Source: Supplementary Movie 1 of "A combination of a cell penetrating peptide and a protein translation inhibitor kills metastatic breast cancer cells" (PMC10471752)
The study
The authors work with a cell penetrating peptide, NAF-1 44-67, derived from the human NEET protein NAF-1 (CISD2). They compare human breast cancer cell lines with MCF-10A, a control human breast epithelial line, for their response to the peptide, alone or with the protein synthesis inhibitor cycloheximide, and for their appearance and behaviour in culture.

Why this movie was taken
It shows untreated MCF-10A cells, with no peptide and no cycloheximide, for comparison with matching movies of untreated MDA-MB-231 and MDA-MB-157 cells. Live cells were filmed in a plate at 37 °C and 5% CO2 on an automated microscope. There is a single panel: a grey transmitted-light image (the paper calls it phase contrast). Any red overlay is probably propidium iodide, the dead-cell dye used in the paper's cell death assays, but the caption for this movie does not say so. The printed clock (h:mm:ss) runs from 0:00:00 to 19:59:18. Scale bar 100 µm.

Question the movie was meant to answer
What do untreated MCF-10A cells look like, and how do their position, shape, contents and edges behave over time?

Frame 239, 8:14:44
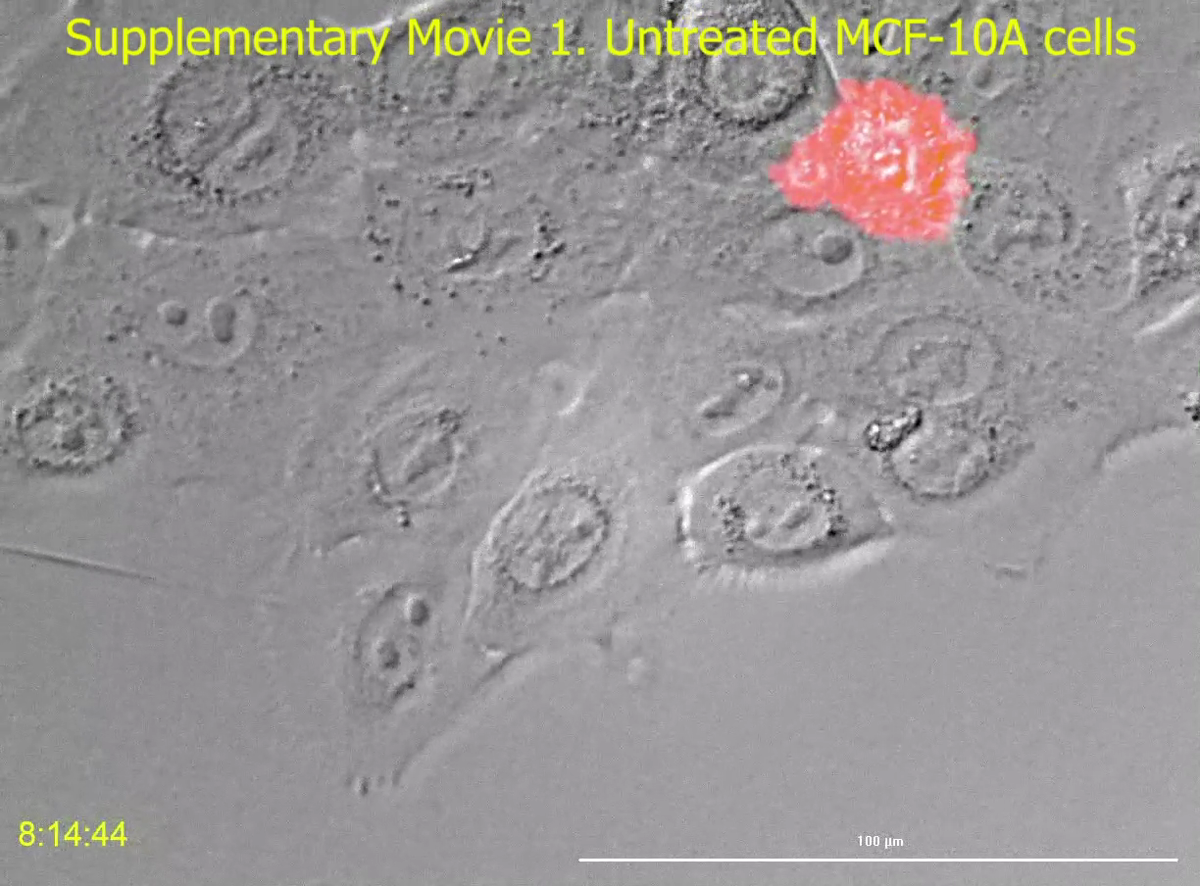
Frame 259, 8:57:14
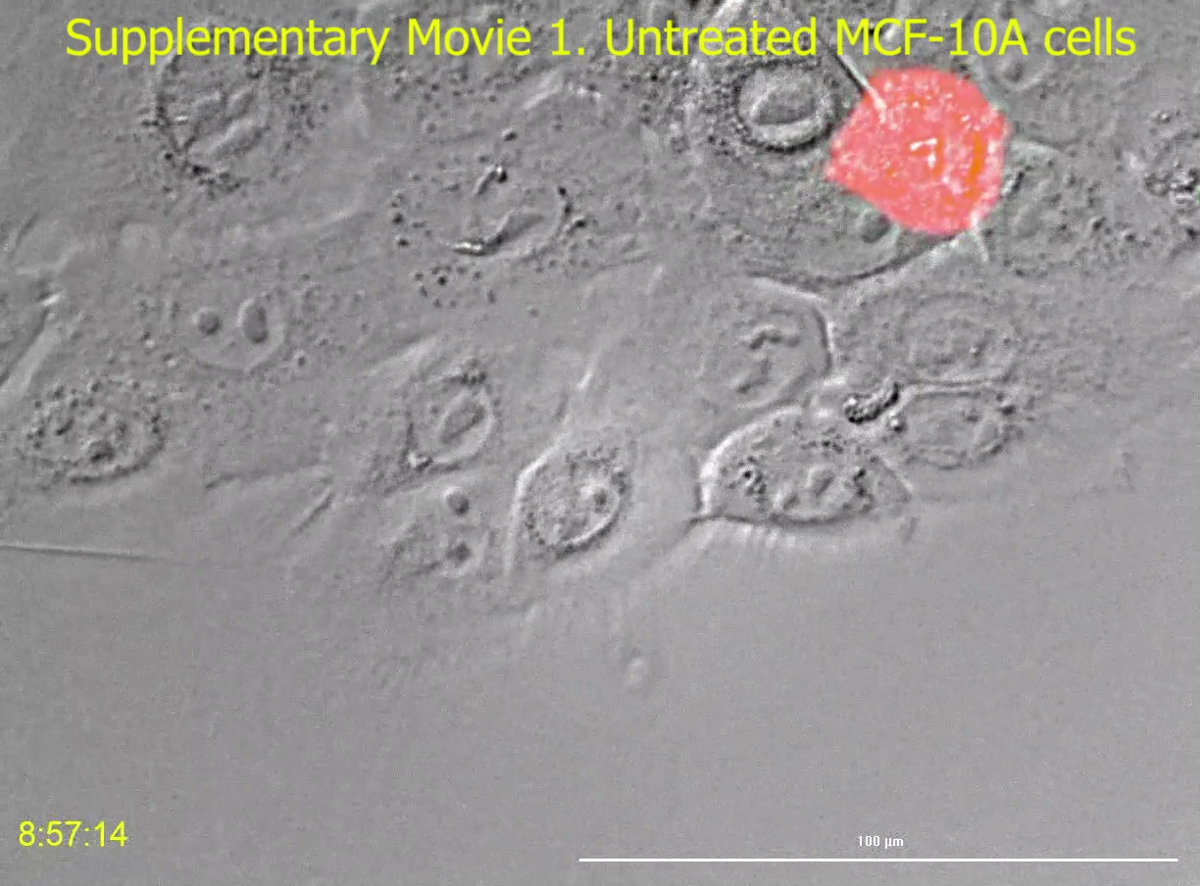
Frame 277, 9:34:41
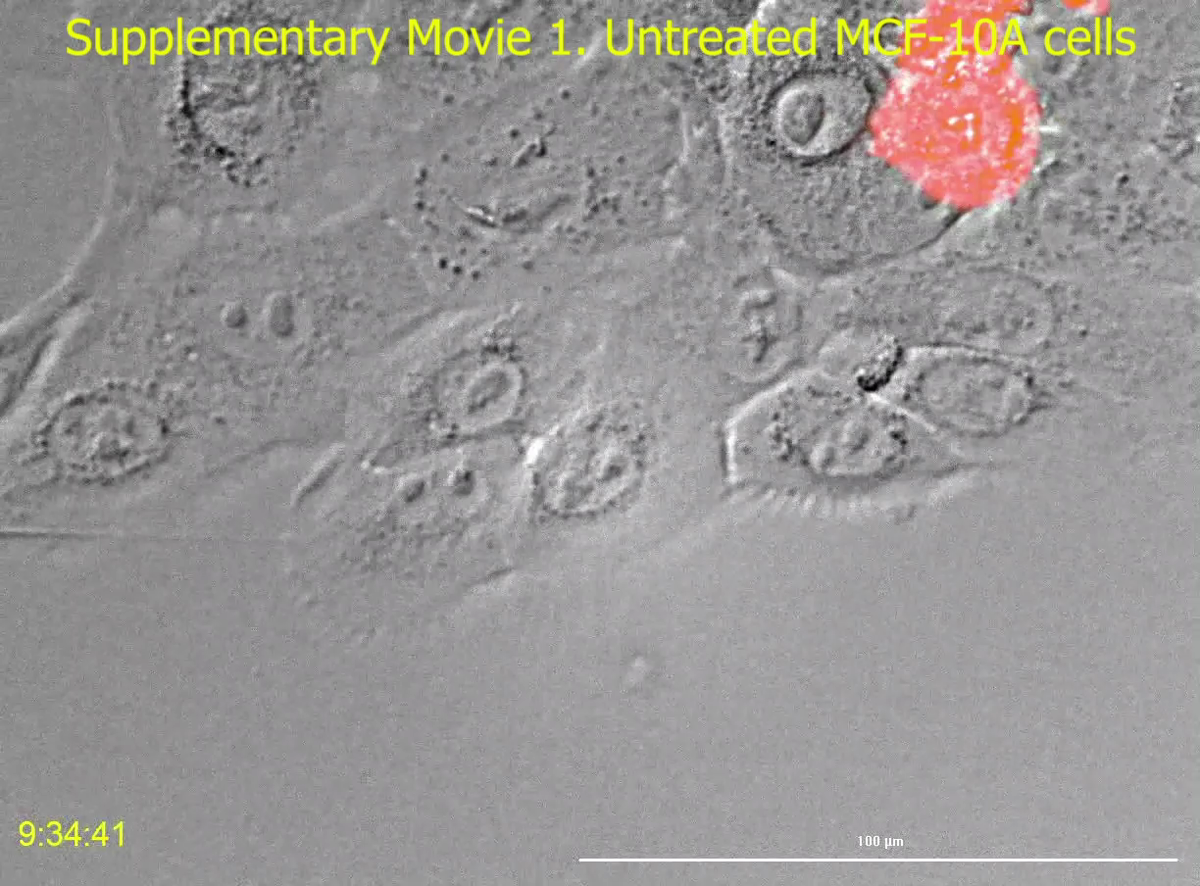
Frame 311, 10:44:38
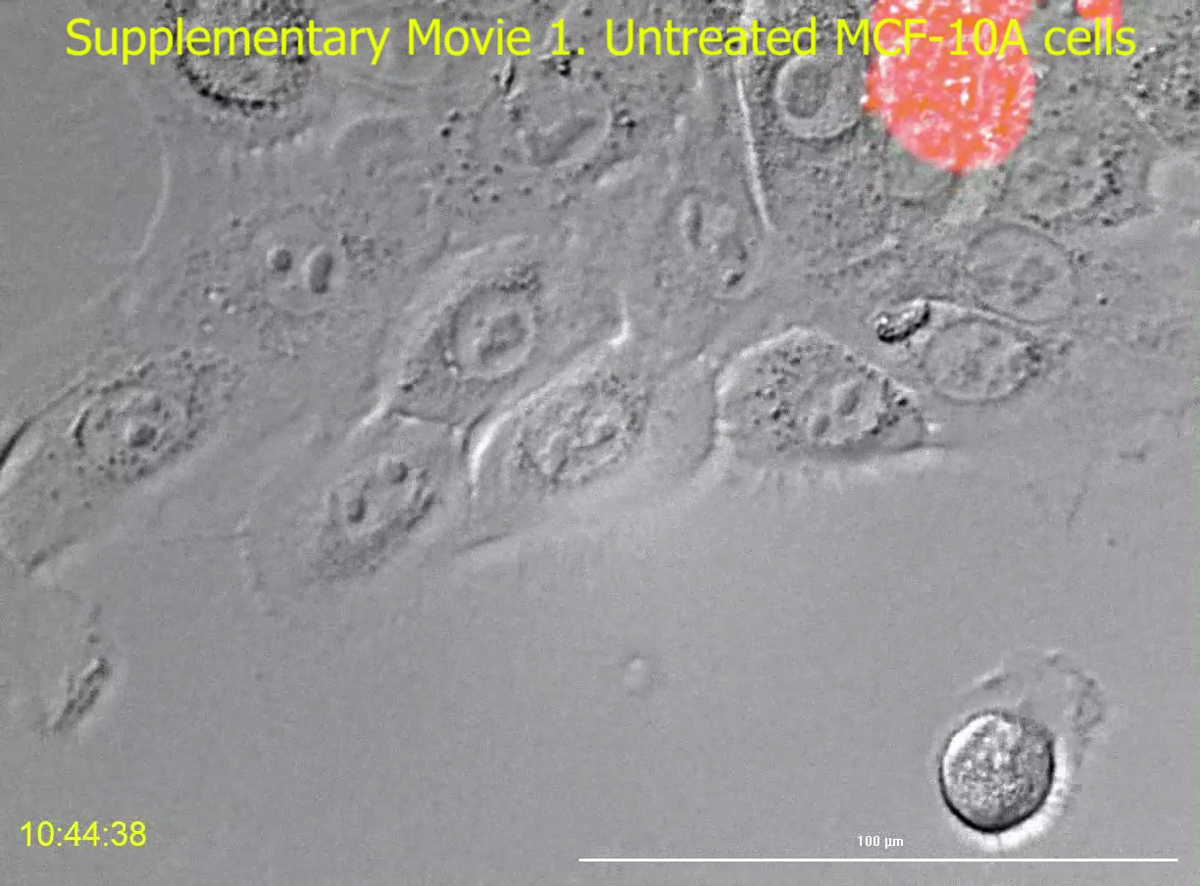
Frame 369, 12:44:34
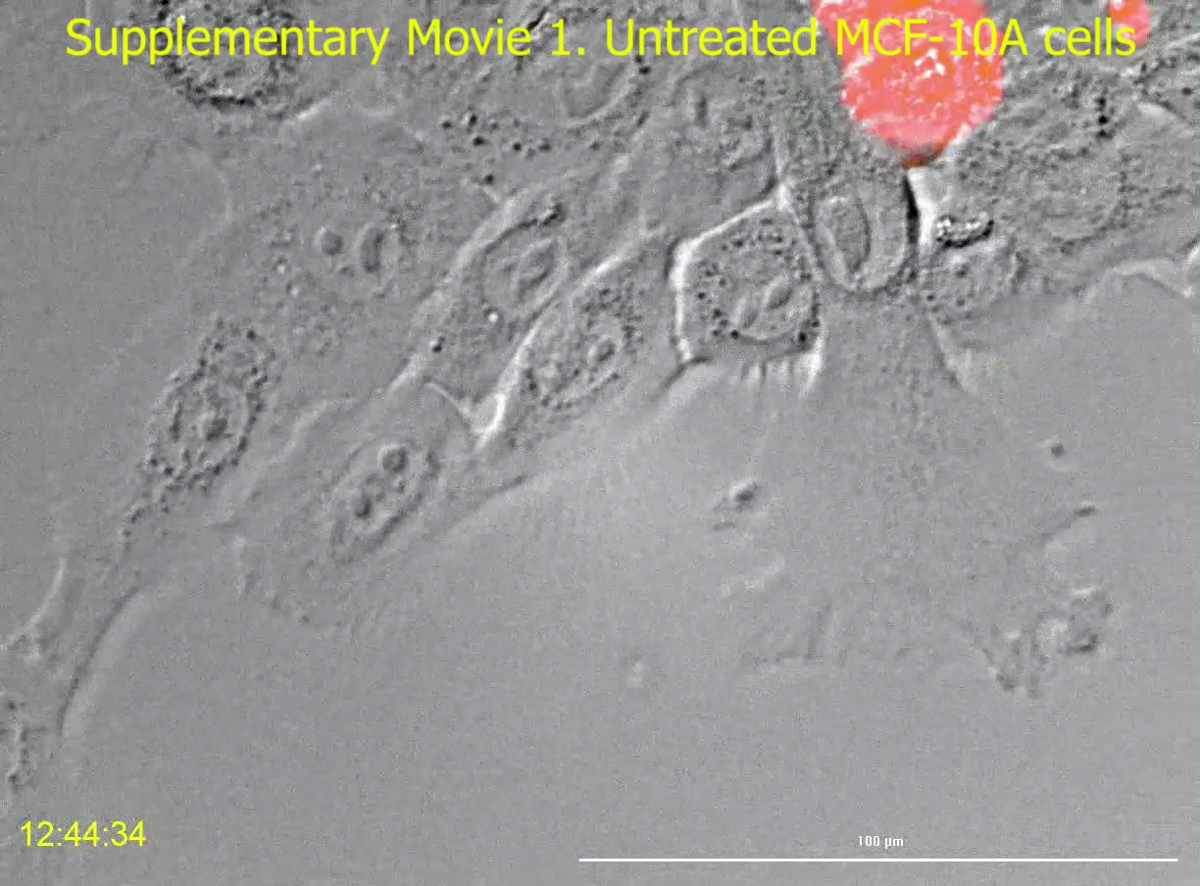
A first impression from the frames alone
Corpse and living nucleus remain stacked for hours without expulsion. Seen: the neighbour's nucleus flattens at the corpse, its nucleolus meets the label edge by 9:34, and a curved outline shows under the corpse's lower edge from about 17:10 to the end. The corpse meanwhile becomes compact and round but stays. Established: living epithelial cells commonly expel dying cells, and epithelial cells can also engulf corpses. Inference: besides a passenger on top, the corpse could be partly engulfed, which would explain why it stays attached and rounds up. Lytic death may also fail to trigger contractile expulsion. It is not proven that the nucleus at 9:34 and the late outline belong to one cell.

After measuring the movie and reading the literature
Living cell's nucleus slides into a corpse's outline
In one untreated breast epithelial culture, one cell bursts and takes up a red dye, a living neighbour's nucleus moves into its outline (most likely beneath it, though depth was not imaged), and the dead cell stays in place among living cells for the remaining 13 hours.

First, the limits. This is one corpse and one traced neighbour in one movie, with no depth, membrane or actin information. Stacking was seen in 0 of 5 other movies. Which body is on top, whether the corpse is attached, and why it stays are untested.

What is seen: an untreated MCF-10A cell bursts at about 6:40, blebs and fills with red dye. A living neighbour has an oval nucleus with one round nucleolus. Because the overlay adds mainly red, the blue channel still shows the transmitted image, and the nucleolus can be followed across the label edge: 59 px outside at f205, level at f276 (9:32), and 19-28 px (3-5 µm) inside at f330-342. The nucleus is squeezed for a while, then rounder. The observation holds.

After about f350 the nucleolus is lost among granules. From about f500 a smooth outline as wide as a nucleus emerges below the label. It descends about 22 px, then keeps its height while the corpse moves 14 px away. This speaks strongly against the reader's own refuting option, that it is the corpse's membrane. A second large nucleus nearby leaves downwards and is not its source. The early nucleus and late outline are probably, not certainly, one cell.

The best reading is a passenger: the neighbour crawls under a lysed cell, which is carried along. Against it, the lower label fringe is smooth and granule-poor, so glow or a bleb may exaggerate the overlap.

Engulfment finds little support. No vacuole rim is seen, area and visible dye persist to 19:59, and the nucleus slides past. But the overlay is near clipping and could hide a faint rim or slow dimming, so a partial cup is not excluded. Rounding is weaker than described: axes fall from 195x167 to 172x159 px, and area fluctuates. One Movie 9 corpse also rounds and persists about 17 hours while neighbours change, in drug-treated cells.

Failed contractile expulsion cannot be tested. If the corpse lies on top, it has already left the sheet and lacks only detachment, which still medium may explain (inference).

Figs 3 and 7 of the source paper, its keyword passages and the supplement list do not mention corpse handling. The nearest known paper opened describes lamellipodia moving beneath apoptotic MDCK cells (PMC7810754). What is left as new is small: one lytic corpse, a whole nucleus, and long retention. Confocal sections would settle the order.

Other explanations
(a) Partial or complete engulfment, about 12%. For: the corpse stays among living cells and loses its spikes. Against: no vacuole rim or crescent nucleus seen round it, no lasting loss of area over 13 h, and the nucleus slides past it. Limits: the overlay is near clipping and would hide a faint rim or slow dimming; partial cups cannot be excluded. A rimmed inclusion beside a nucleus in Movie 7 looks like a contained body, itself unproven. Rounding also occurs in one Movie 9 corpse whose neighbours change.
(b) Living cell creeps over a corpse, about 8%. Against: the corpse travels; not excluded without z.
(c) Overlap is only fluorescence glow, side by side, about 10%. For: smooth lower label zone, strong overlay. Against: the nucleolus lies up to 28 px inside and abuts the granules.
(d) Late outline is the corpse's own membrane, under 5%: it stays put while the corpse moves 14 px.
(e) Lytic death fails to trigger contractile expulsion: a cause, not an alternative geometry; untested. No actin label, open sheet, one death, no apoptotic comparison.

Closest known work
Nearest opened: PMC7810754 (passages). In MDCK, lamellipodia of neighbours protrude underneath a laser-induced apoptotic cell and seal it off basally, with a purse-string completing extrusion; it cites low-density extrusion by crawling with little purse-string, and reports stalled extrusions under altered adhesion. Same: neighbours move beneath a dying cell. Left as new: only that here one spontaneous lytic corpse in an open MCF-10A sheet overlaps a neighbour's whole nucleus and stays for 13 h.
Not opened beyond the search opening: PMC10356898 (RPE1 cells phagocytose dead cells; the class of the engulfment rival) and PMC10611922 (organelles stay in pyroptotic corpses). The search for necrotic-cell extrusion gave mostly reviews and no direct match; with three or four searches, an earlier report may well exist.

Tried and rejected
Dish-mark tracking for drift failed. Circularity rejected because title text cuts the corpse. Red intensity rejected as a measure of digestion because the overlay is near clipping. Arc-detector values at f470-488, f494 and f542-554 rejected because it locked on the label rim or an outlier. First run failed on an import; the first texture run on a missing key, repeated in a check. The second large nucleus passing from the upper left (f247-366) was considered as source of the late outline; it leaves downward and ends outside the corpse.

